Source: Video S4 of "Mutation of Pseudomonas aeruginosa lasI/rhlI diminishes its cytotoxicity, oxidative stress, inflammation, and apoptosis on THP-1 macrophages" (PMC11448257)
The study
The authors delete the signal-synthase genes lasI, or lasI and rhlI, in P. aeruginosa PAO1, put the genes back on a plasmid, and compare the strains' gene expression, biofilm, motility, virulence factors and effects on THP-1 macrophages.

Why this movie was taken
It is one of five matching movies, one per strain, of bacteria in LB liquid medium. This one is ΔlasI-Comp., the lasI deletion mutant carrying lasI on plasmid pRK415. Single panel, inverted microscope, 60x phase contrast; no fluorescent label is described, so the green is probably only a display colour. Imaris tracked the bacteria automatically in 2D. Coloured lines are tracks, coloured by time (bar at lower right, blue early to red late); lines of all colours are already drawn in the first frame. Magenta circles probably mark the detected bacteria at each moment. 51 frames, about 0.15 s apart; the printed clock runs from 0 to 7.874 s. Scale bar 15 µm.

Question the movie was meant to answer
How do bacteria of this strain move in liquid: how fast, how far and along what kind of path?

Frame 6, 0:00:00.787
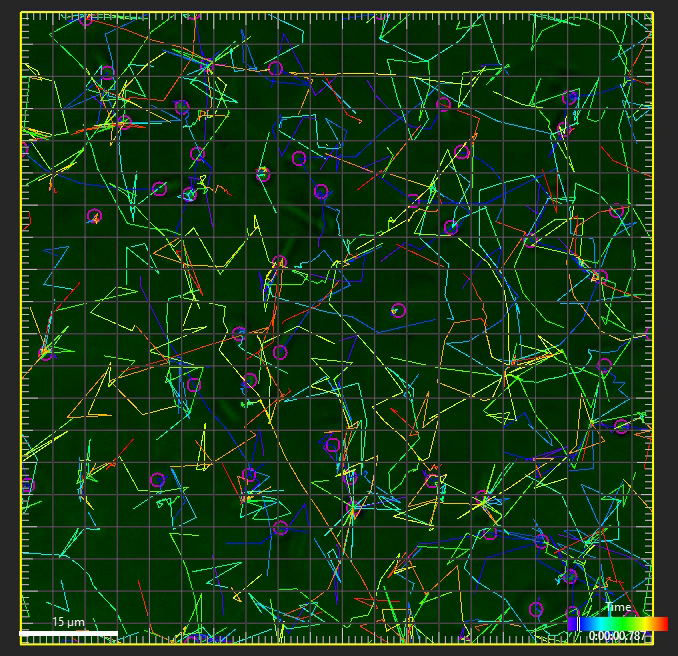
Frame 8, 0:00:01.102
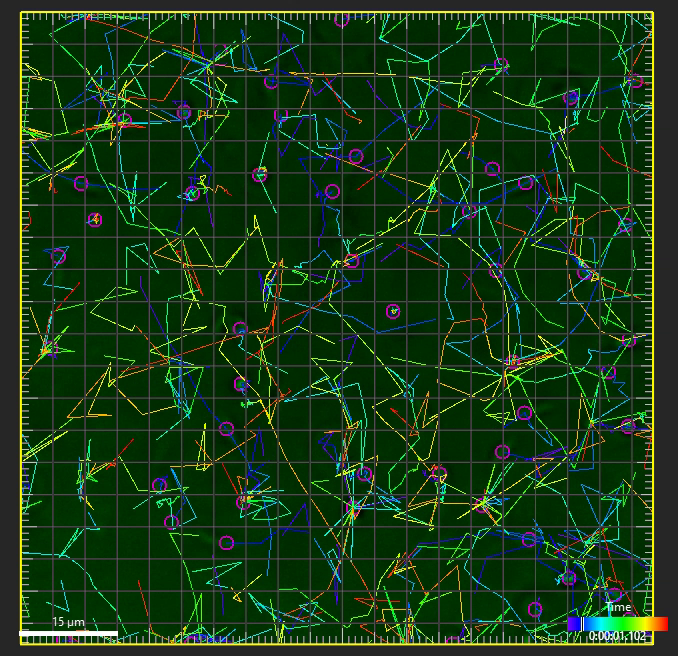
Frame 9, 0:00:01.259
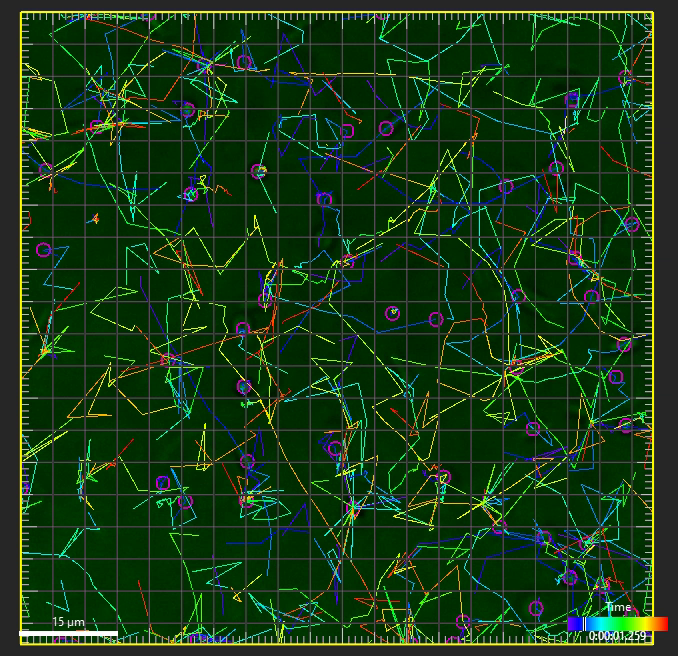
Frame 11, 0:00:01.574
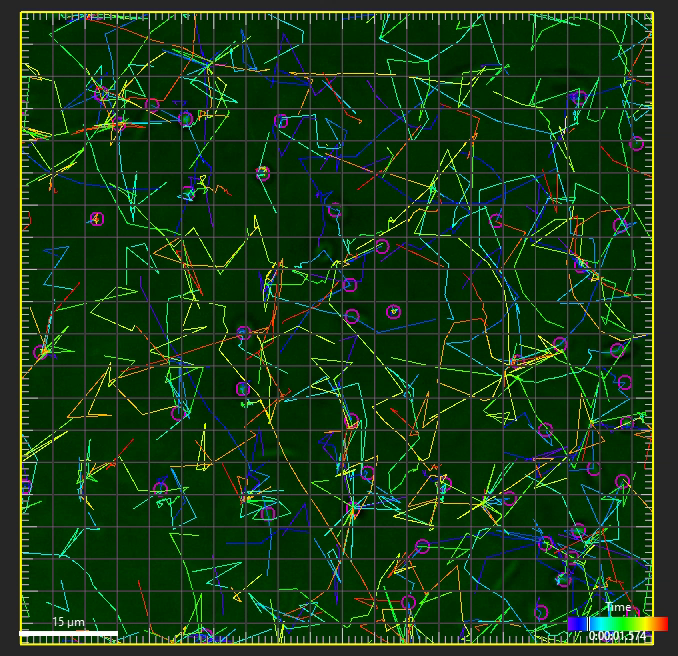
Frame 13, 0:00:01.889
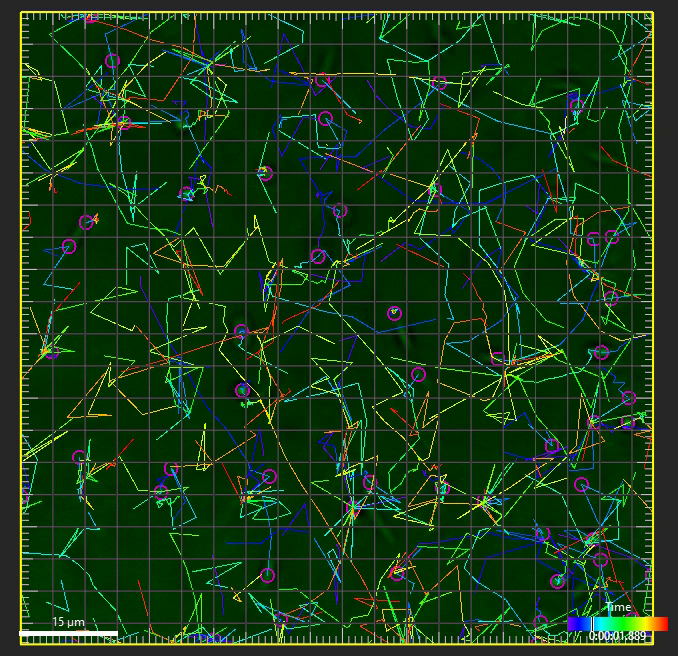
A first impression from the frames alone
Slow cells share one slow, reversing drift, so part of the apparent weak swimming may be liquid motion. The notes judged these cells over one or two steps and mostly found no shared drift. Followed by eye over the whole movie, all four have a similar time course. Each moves down the field by very roughly 4-8 µm until about frames 23-28, then back up by roughly 3-7 µm. From about frame 25 to the end all four also move to the right, by roughly 4-13 µm. A further slow cell toward the upper left moves right by about 4-5 µm over the last ten frames. The haloed cell and the central blemish stay within about 1-2 µm, so stage motion does not explain it. Independent Brownian walks should not turn around together. I infer a weak, changing flow in the liquid. Different heights above the glass, and so different positions in a shear flow, could explain the unequal amplitudes. The flow would be a few µm/s, which is small for fast swimmers but comparable to the slow class and able to inflate its speed. Against this, sideways motion before frame 25 is not shared, and track identities were followed by eye.

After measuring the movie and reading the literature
Liquid drift probably moves slow bacteria together
In this clip 14 of 15 tracks of slow bacteria tended to move together, first down and then up and to the right at 1-3 µm per second, while a stuck cell stayed put, so the liquid was probably drifting, though this accounts for only about a third of their movement.

Bacteria in still liquid should move independently: swimmers go where their flagella push them, and non-swimmers jiggle. The first reader saw four slow cells drift and turn together and suspected the liquid. The decisive test, passive beads in the same preparation, cannot be run here, and an image-based check gave no firm confirmation once the tracked slow cells were masked. What follows rests on the tracks.

I re-detected and re-linked the marked cells. Fourteen of 15 slow tracks, from about 12 cells, follow the mean of the others (r 0.38-0.81); one at lower right does not. Singly, few are significant (4 by rotation, 2 by time shift). Together they are: mean pairwise correlation 0.40, never matched in 500 rotations or 500 time shifts, and it holds in 8 of 8 linking and smoothing settings. Tracks the reader had not named show it, and pairs over 45 µm apart agree as well as near ones. The shared motion goes down the field at up to 1.9 µm/s around frames 7-16, turns right and up from about 22-25, and pushes right at 3 µm/s near the end. Of the four named cells, two fit, one fits across a gap in its track, and one turns later than claimed.

Is it the stage? The central blemish cannot tell: it and a second stationary 'bacterium' sit at the same place in all five movies, so they are in the optics, and Imaris marked them as cells. The haloed cell, the one valid reference, stays within 1.5 µm. Moving liquid is then the best explanation, inferred and not seen directly.

How much does it matter? Subtracting the flow removes about a third of the slow cells' mean squared displacement over 0.6-1.9 s, and the same flow at the wrong time increases it. From one frame to the next it removes only 11%, so the reader's idea that it inflates slow-cell speed is supported only weakly. The remaining motion is not shown to be passive.

Other strains: ΔlasIΔrhlI has no shared drift, although half this flow would have been detected. ΔlasIΔrhlI-Comp. is suggestive, depending on settings. PAO1 and ΔlasI are undecided for lack of power.

The paper mentions no drift correction in the passages and panels examined. Its X-axis displacement metric could be affected, but that is untested. Drift of non-motile bacteria is known (PMC9069135; PMC6759568). This is a probable, ordinary experimental disturbance: a caution about this clip, not new biology.

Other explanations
1. Stage or frame drift, about 5%. For: shared direction over the field; only one valid reference. Against: that reference, the haloed cell, stays within 1.5 µm while others shift 5-10 µm.
2. Chance agreement of independent paths, about 5%. For: single tracks are mostly not significant, about 12 cells only. Against: pooled nulls, 8 of 8 settings, unnamed tracks.
3. Linking artefact, about 2%. For: circles jump between cells. Against: 8 of 8 settings, and the images show the two left-of-centre cells moving.
4. Active collective motion, stirring by swimmers, or taxis, about 8%. For: swimmers are present, and super-linear motion remains after subtraction. Against: about 26 detected cells per 97 x 97 µm plane is dilute; correlation persists beyond 45 µm. Not tested directly.

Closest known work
Nearest: PMC9069135 (passages opened), B. subtilis holographic tracking: shared drift and convection of dead or non-motile cells recognised and separated from swimming. Same phenomenon; differs in being heat-driven and another species.
PMC6759568 (passages opened), P. aeruginosa in liquid and at a surface: tracks classed by speed and MSD slope, with a drifting non-motile bacterium as an example. Same organism; no shared reversing drift in the passages read.
PMC3909247 (passages opened), P. aeruginosa 3D tracking: Brownian motion smoothed; no bulk-drift analysis in the passages read.
PMC7191716 (searched within): no match for drift, flow, Brownian or non-motile.
Left as new: only that this published clip contains such drift, and that Imaris tracked two optical blemishes as cells in these movies.

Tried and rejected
Central blemish as stage reference: rejected, camera-fixed in 5 of 5 movies. Haloed cell leaning with the flow: no (r 0.01). Image correlation as independent proof: not firm once tracked cells are masked. Per-track significance: mostly failed. Repeat in S5: depends on settings. S1 and S2 as drift-free controls: rejected for low power. All slow motion passive: not shown.

